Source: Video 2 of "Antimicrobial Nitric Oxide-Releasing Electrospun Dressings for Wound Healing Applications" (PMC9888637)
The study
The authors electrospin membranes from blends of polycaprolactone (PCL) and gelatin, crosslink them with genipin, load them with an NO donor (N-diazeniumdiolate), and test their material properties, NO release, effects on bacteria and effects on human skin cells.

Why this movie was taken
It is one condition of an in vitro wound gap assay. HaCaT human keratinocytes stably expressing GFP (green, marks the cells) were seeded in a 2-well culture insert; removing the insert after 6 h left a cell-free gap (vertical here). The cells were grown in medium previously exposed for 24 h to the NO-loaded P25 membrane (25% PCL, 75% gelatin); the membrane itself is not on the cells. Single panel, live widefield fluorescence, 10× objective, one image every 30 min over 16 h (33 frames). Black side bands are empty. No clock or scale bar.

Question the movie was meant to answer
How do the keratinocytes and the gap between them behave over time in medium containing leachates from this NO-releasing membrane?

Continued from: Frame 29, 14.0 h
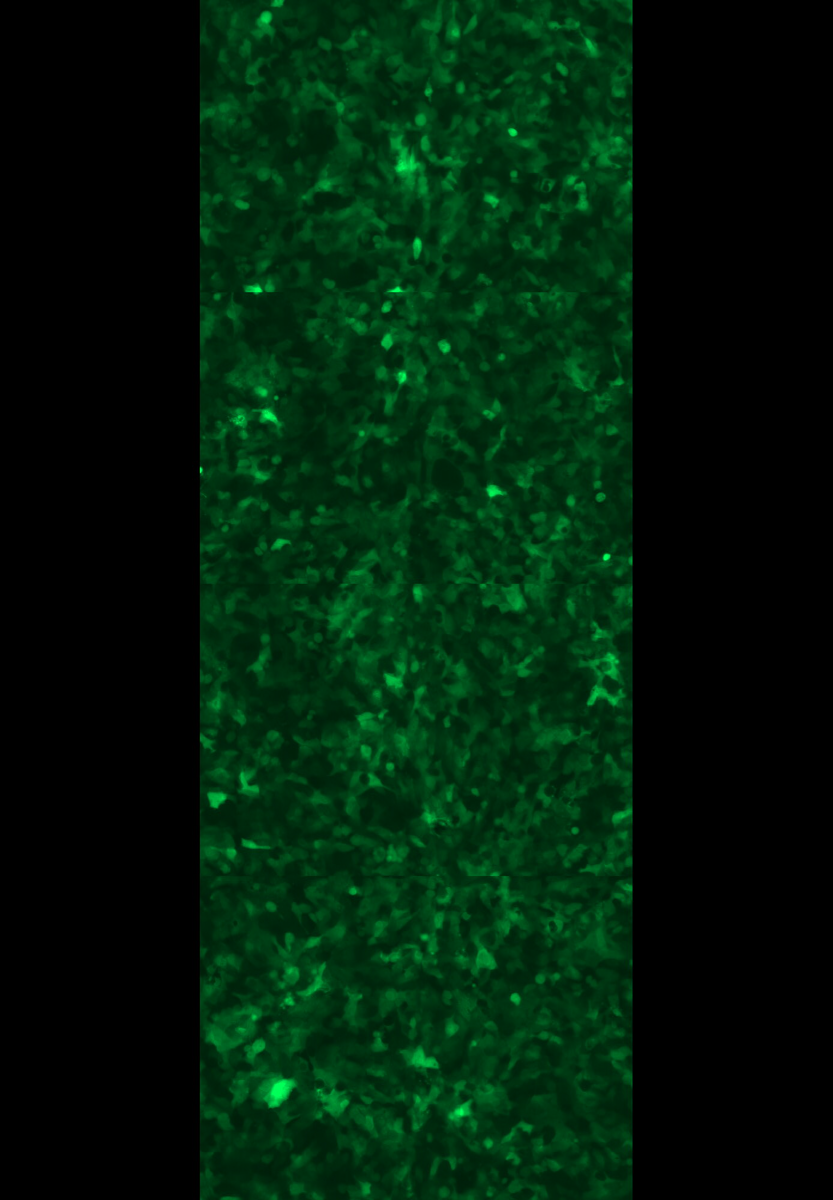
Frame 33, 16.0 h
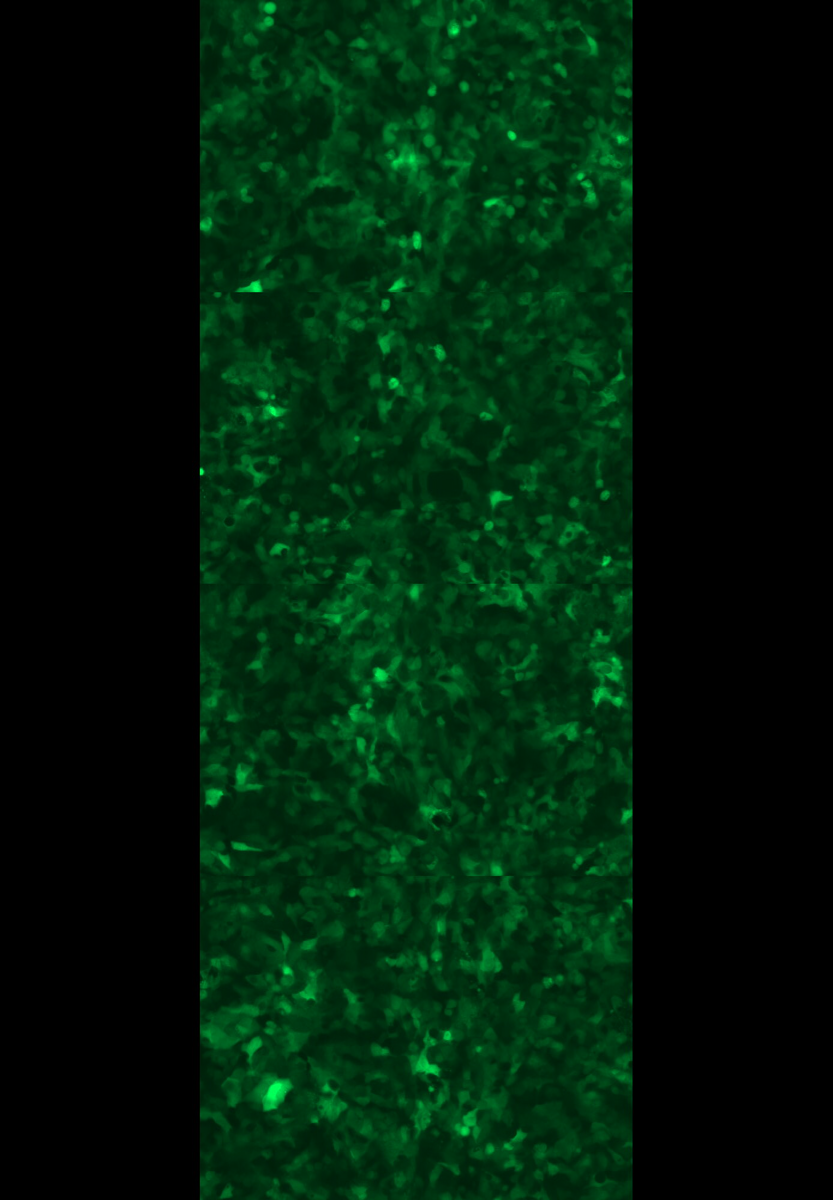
The gap stays closed to the end of the movie, and the joined keratinocytes keep reshaping and probably dividing with little net travel. Cells in the middle and lower parts still creep slowly away from the seam on both sides, now including the large bright cell at lower left, so the sheet continues to relax slightly without reopening. The former seam is still harder to trace, consistent with crowding and contact inhibition.

Right of the central seam, an irregular cell rounds up at 14.5 h, becomes two-lobed by 15.0 h and forms a side-by-side pair by 16.0 h. That sequence and speed fit mitosis and cytokinesis better than blebbing. With the two probable divisions seen during closure, it suggests that proliferation continues in this medium, although so few visible divisions can have added little to the new coverage. Nearby cells round up by 15.5–16.0 h, but the movie ends before their fate is clear.

Other cells become branched or stretched beside dark spaces, notably the bright pair near the lower seam. They may be remodelling contacts around GFP-dim neighbours, or local retraction may be opening small holes. A rounded dark area with a smooth rim in the right sheet, carried inward intact since the start, is still unfilled and slightly wider. Neighbours have not invaded it, so a GFP-negative cell or trapped object seems as likely as free space. No broad sheet loss appears, so this medium permits closure; whether NO speeds it requires a control.

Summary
HaCaT keratinocytes closed the gap as two cohesive sheets. Free space gave edge cells room to advance, probably through Rac-driven lamellipodia gripping via integrins, while E-cadherin junctions coupled the rows behind. GFP shows none of these molecules directly. At 0 h the gap was open along its whole length and many cells were still compact. Both fronts started slowly, sped up over the first hours and narrowed the gap by nearly 40% by 4 h, with followers moving with the edge. Facing lobes nearly met at 6 h. By 8 h the middle and the top end had joined, with a thin dim seam between them and an open pocket below. The lower gap began about as wide as the upper one but lagged between 2 and 6 h; it closed by about 10 h through continued advance of both fronts, with little zippering. Travel then died out from the seam outward, last in the lower left, and from about 13 h cells in the middle and lower parts crept slightly back, as crowding and relaxation would predict. Probable divisions appeared at 5–5.5 h, 9–9.5 h and 14.5–15 h. Isolated probable deaths never stopped the advance.

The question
The movie answers clearly how the cells and gap behave in this medium: keratinocytes migrate from both sides and close the gap by about 10 h, then hold a joined sheet to 16 h. The 0, 4 and 8 h frames show the advance; the 10 h frame shows closure, and 12–16 h show stability. Dim stretches may still conceal tiny holes.

It answers only partly what the leachates do. They do not prevent migration or cause obvious widespread death. In other work, NO donors at 0.1–100 µM sped HaCaT migration, 500 µM of two of the donors inhibited it and 1,000 µM was toxic (PMC4370851); the dose here is not shown. Three unlabelled movies from the same study close later, at roughly 12–13 h, but their gaps start about a quarter wider, and this movie's closing speed lies within their range. Earlier closure here is therefore no evidence that NO speeds migration. Identified controls, replicates and NO measurements would be needed.

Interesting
First, motion started near the fronts and soon matched several rows back; after contact, the halt spread outward from the seam and the cells then recoiled slightly. A wave of polarised motility spreading back from the edge is reported in other epithelia (PMC7235313), and compression may explain the recoil. I am confident of the halt and recoil, less of the starting delay, and not of their causes. Velocity mapping, traction microscopy and E-cadherin blockade could separate junctional pulling, follower crawling and pressure.

Second, many compact cells became flatter as the gap closed, so post-seeding spreading may have supplied some of the new coverage; the few visible divisions probably added little. Spreading is fairly clear; its share is unknown. Tracking nuclei and cell areas, with and without mitomycin C, or starting after full spreading, would test this.

Third, an apparently dying cell vanished between 9.5 and 10 h without leaving a visible hole, suggesting neighbours extruded it and sealed the space. I am moderately sure of death, less of extrusion; simple detachment is possible. Caspase-3/7 and membrane-integrity dyes with confocal actin imaging would distinguish them, and comparison with control medium would show whether leachates raise the death rate.

